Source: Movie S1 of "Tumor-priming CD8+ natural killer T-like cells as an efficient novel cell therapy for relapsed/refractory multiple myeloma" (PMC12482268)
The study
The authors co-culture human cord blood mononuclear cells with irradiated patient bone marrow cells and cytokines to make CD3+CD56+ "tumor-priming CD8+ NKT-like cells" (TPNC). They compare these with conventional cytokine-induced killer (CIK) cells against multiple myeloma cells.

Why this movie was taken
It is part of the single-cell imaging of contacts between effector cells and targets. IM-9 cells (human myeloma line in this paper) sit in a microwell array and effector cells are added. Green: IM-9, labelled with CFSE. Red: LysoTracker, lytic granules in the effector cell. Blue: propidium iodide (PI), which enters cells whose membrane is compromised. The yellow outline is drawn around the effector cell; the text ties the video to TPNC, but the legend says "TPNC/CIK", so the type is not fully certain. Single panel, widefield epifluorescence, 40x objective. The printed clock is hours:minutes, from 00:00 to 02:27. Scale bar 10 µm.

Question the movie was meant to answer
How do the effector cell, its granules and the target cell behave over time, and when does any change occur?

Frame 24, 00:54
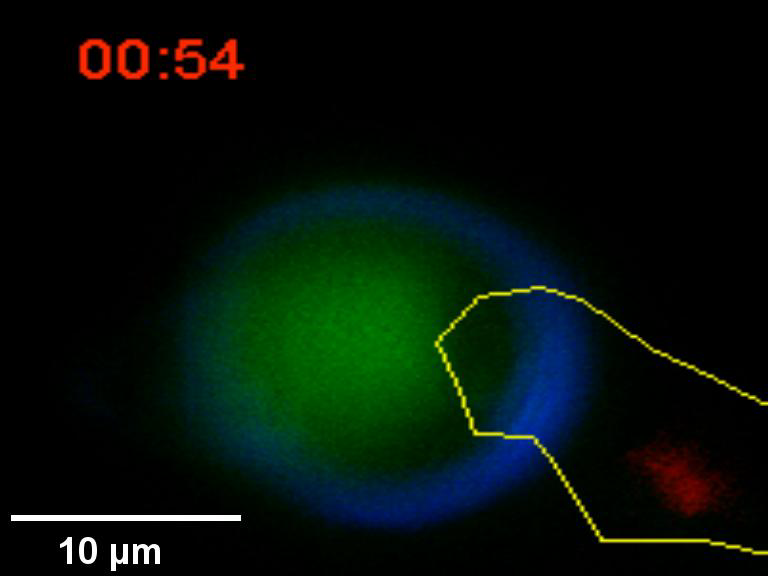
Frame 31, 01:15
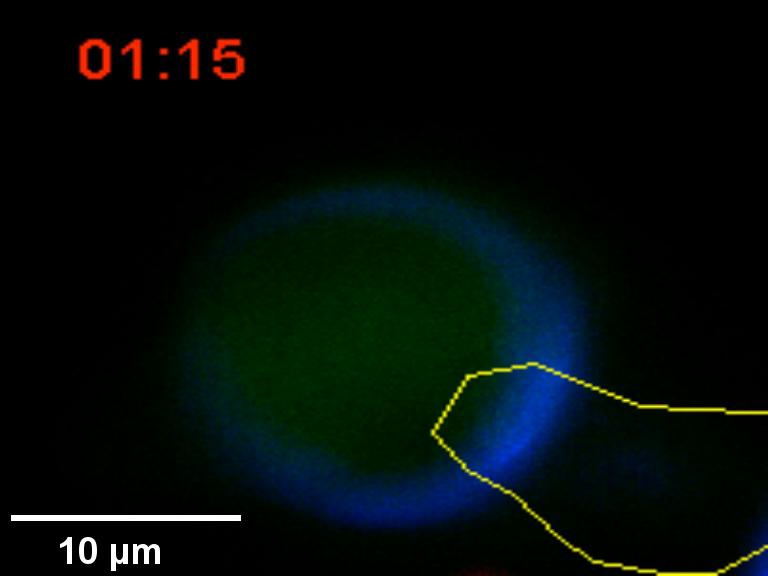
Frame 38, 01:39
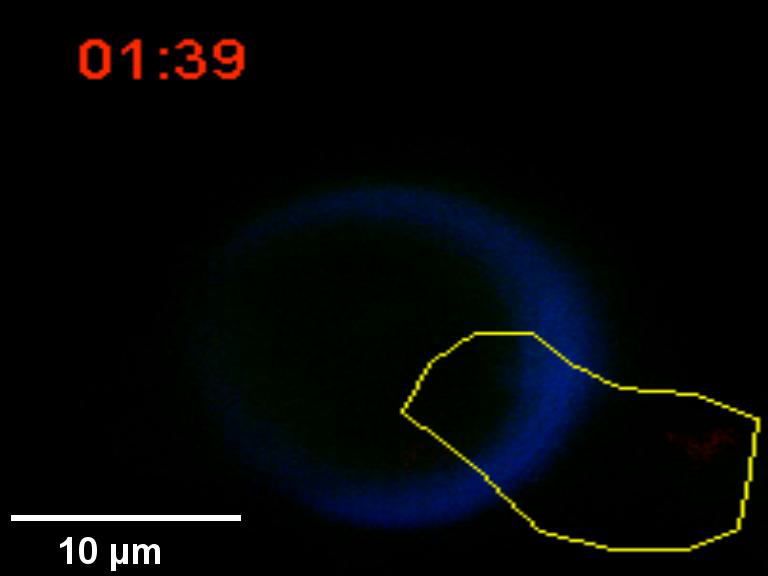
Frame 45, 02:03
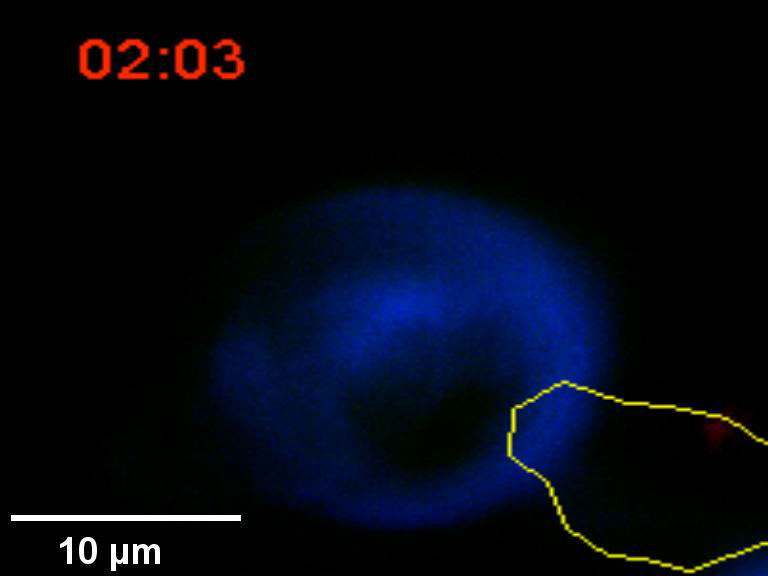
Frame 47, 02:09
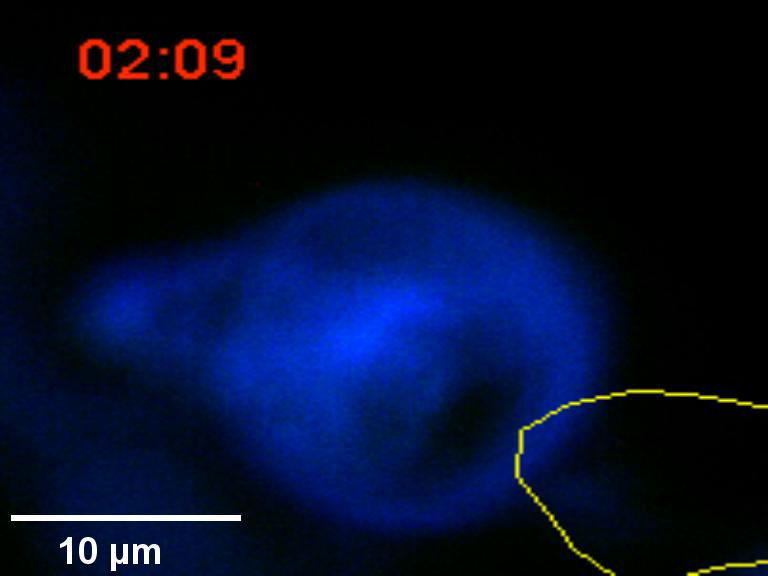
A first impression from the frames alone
IM-9 loses almost all CFSE long before PI enters. Seen: CFSE falls quickly from about 01:03 and is nearly undetectable by 01:27, yet internal PI first appears at 01:48 and is strong only at 02:03. Established: CFSE-labelled proteins are covalently tagged and much larger than PI, so simple membrane rupture should admit PI before or together with protein loss. Inference: one step may remove or hide CFSE without opening the membrane to PI, such as shedding of sealed cytoplasmic fragments, loss of esterified or unbound dye, quenching, or the cell leaving focus. The notes report the same order in the paper's other pair, which makes a single focus accident less attractive. CFSE loss may then be an early death marker distinct from PI entry.

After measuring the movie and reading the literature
Target's green dye fades before death dye shows
In one of the two filmed myeloma cells under attack, the green cell dye spread across the well and faded within about half an hour, roughly 15 to 25 minutes before the death dye became visible, but in the other cell the dye faded slowly and its remainder vanished in the same 3-minute step in which the death dye entered.

First, what is missing. No effector-free well, raw data, z-stack or second dye exists in these files, so neither cause nor membrane state can be tested, and 50-69% of blue pixels inside the well are clipped to zero before PI appears. 'No PI' means none above the display floor.

Within that limit the observation is real in 1 of 2 cells. The IM-9 target fades gently from 00:33 to 01:03 (half-time about 75 min), then fast from 01:06 to 01:30 (about 7 min, or 14 min with a generous offset restored). By 01:30-01:33 green is about 8-9% of its 01:03 level. A first PI wisp appears at 01:48-01:51 and rises clearly at 01:54-01:57, a gap of about 15-24 min.

The first reader did not describe how the dye goes. Until 01:09 the target is a compact bright body beside a dark crescent; at 01:12-01:15 green fills the well almost evenly, then dims as a unit. The rim shows no focus step. Total field green falls sixfold and the halo outside the well shrinks, which argues against simple sideways blur; a very wide blur could still be clipped.

The other cell goes against an early, PI-free marker. In Supplementary Movie 2 green declines slowly, rebounds partly, and fluctuates with the rim (r about 0.7-0.8). At 02:24 PI enters and extranuclear green falls from 23.6 to 3.7 in the same 3-minute step, the ordinary expectation for membrane rupture. 'Dims before PI' holds in 2 of 2; 'lost abruptly well before PI' in 1 of 2.

The paper uses CFSE only as a label and PI as the sign of killing. Fig. 5C jumps from green at 0:21 to blue at 1:57, so the end state is shown but not timed or discussed. Its flow assay counts dead targets that remain CFSE-positive. Nearest known result: PMC9043813, sudden loss of a cytosolic reporter with swelling in secondary necrosis of CTL targets; calcein leakage in microwells is also established. Only the displayed lag before PI, in one cell, is left as new.

My reading of the fast phase (inference): collapse and leakage with late-visible PI, about 40%, though PI should enter first and did so no later than CFSE loss in movie 2; cell moving out of view, about 25%; true loss through a membrane closed to PI, about 15%; bleaching or rescaling, about 12%. The slow phase is probably ordinary dye loss. CFSE loss as a separate early death marker is not established.

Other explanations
1) The IM-9 cell rises out of view or leaves the well, and the later PI-positive body is its corpse or another cell: about 25%. For: PI material is irregular with a tail outside the well at 02:09; other PI-positive bodies pass at 02:12-02:15 (supplied frames). Against: green stays within the well footprint, its centre does not walk out (f30-36 within about 15 px), no outside halo grows (8.1, 2.6, 1.2 at f28, f30, f36), field total falls sixfold. Caveat: clipping can hide a very wide blur. 2) CFSE loss through a membrane still closed to PI (blebs, export, pH quenching in early apoptosis): about 15%. For: no displayed PI for about 40 min. Against: no blebs resolved, 0 of 1 other cell, interior blue clipped. 3) Bleaching or display rescaling for the fast phase: about 12%. Against: about tenfold acceleration (sevenfold with a 20-level offset) and shape change; rim blue stays about 28-49 over f28-42. 4) Other: about 8%.

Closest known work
Nearest: PMC9043813 (opened, passages): CTL-attacked NALM6 leukaemia targets with a cytosolic FRET protein; primary necrosis = parallel loss of both signals, secondary necrosis = sudden drop with volume increase. Same: sudden loss of cytosolic fluorescence with apparent swelling. Left as new: only the displayed lag between CFSE loss and PI, in one cell. PMC3464457 (opened): calcein leak from NK targets in microwells, its slope read as rate of death; calcein is not covalent, no PI ordering. PMC4820656 (opened): calcein loss marks death in microwells. PMC13017253 (opened): dye release and PI uptake disagree for complement killing; population assay. PMC3442097 (opened, meeting abstract): a CFSE-loss killing readout turned out to be mainly monocyte-derived, a caution. PMC8410835 (opened): reversible perforin damage with nuclear GFP leaking into the cytosol, not out of the cell. PMC9647090 (opened): microwell killing scored by dead-cell dye; no CFSE loss in passages read. PMC8624610 (opened): CFSE with 7-AAD, no ordering in passages read. Kim 2019 Lab Chip (the array method) was not returned by the search and not read.

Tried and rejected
Automatic ring segmentation failed (1 inner pixel); fixed ellipses used instead. Stage drift or focus step: not supported (rim). Sideways blur by defocus: tested late by field sum and halo, not supported, though clipping limits the test. Display offset as sole cause: acceleration remains with 20 levels added. Single bleaching rate: rejected for the fast phase only. Hidden PI: could not be rejected, since 50-69% of interior blue pixels are at zero. Blue objects outside the well are visible in many of the silent frames but vary strongly (corner mean 1-48), and the rim stays visible, so the blue channel was on. Positive control: the same region catches both PI jumps (under 1 to 109 in movie 2; 5 to 16 to 53 in main). Movie 2 after 02:30 was not used for extranuclear CFSE because PI glow spreads.

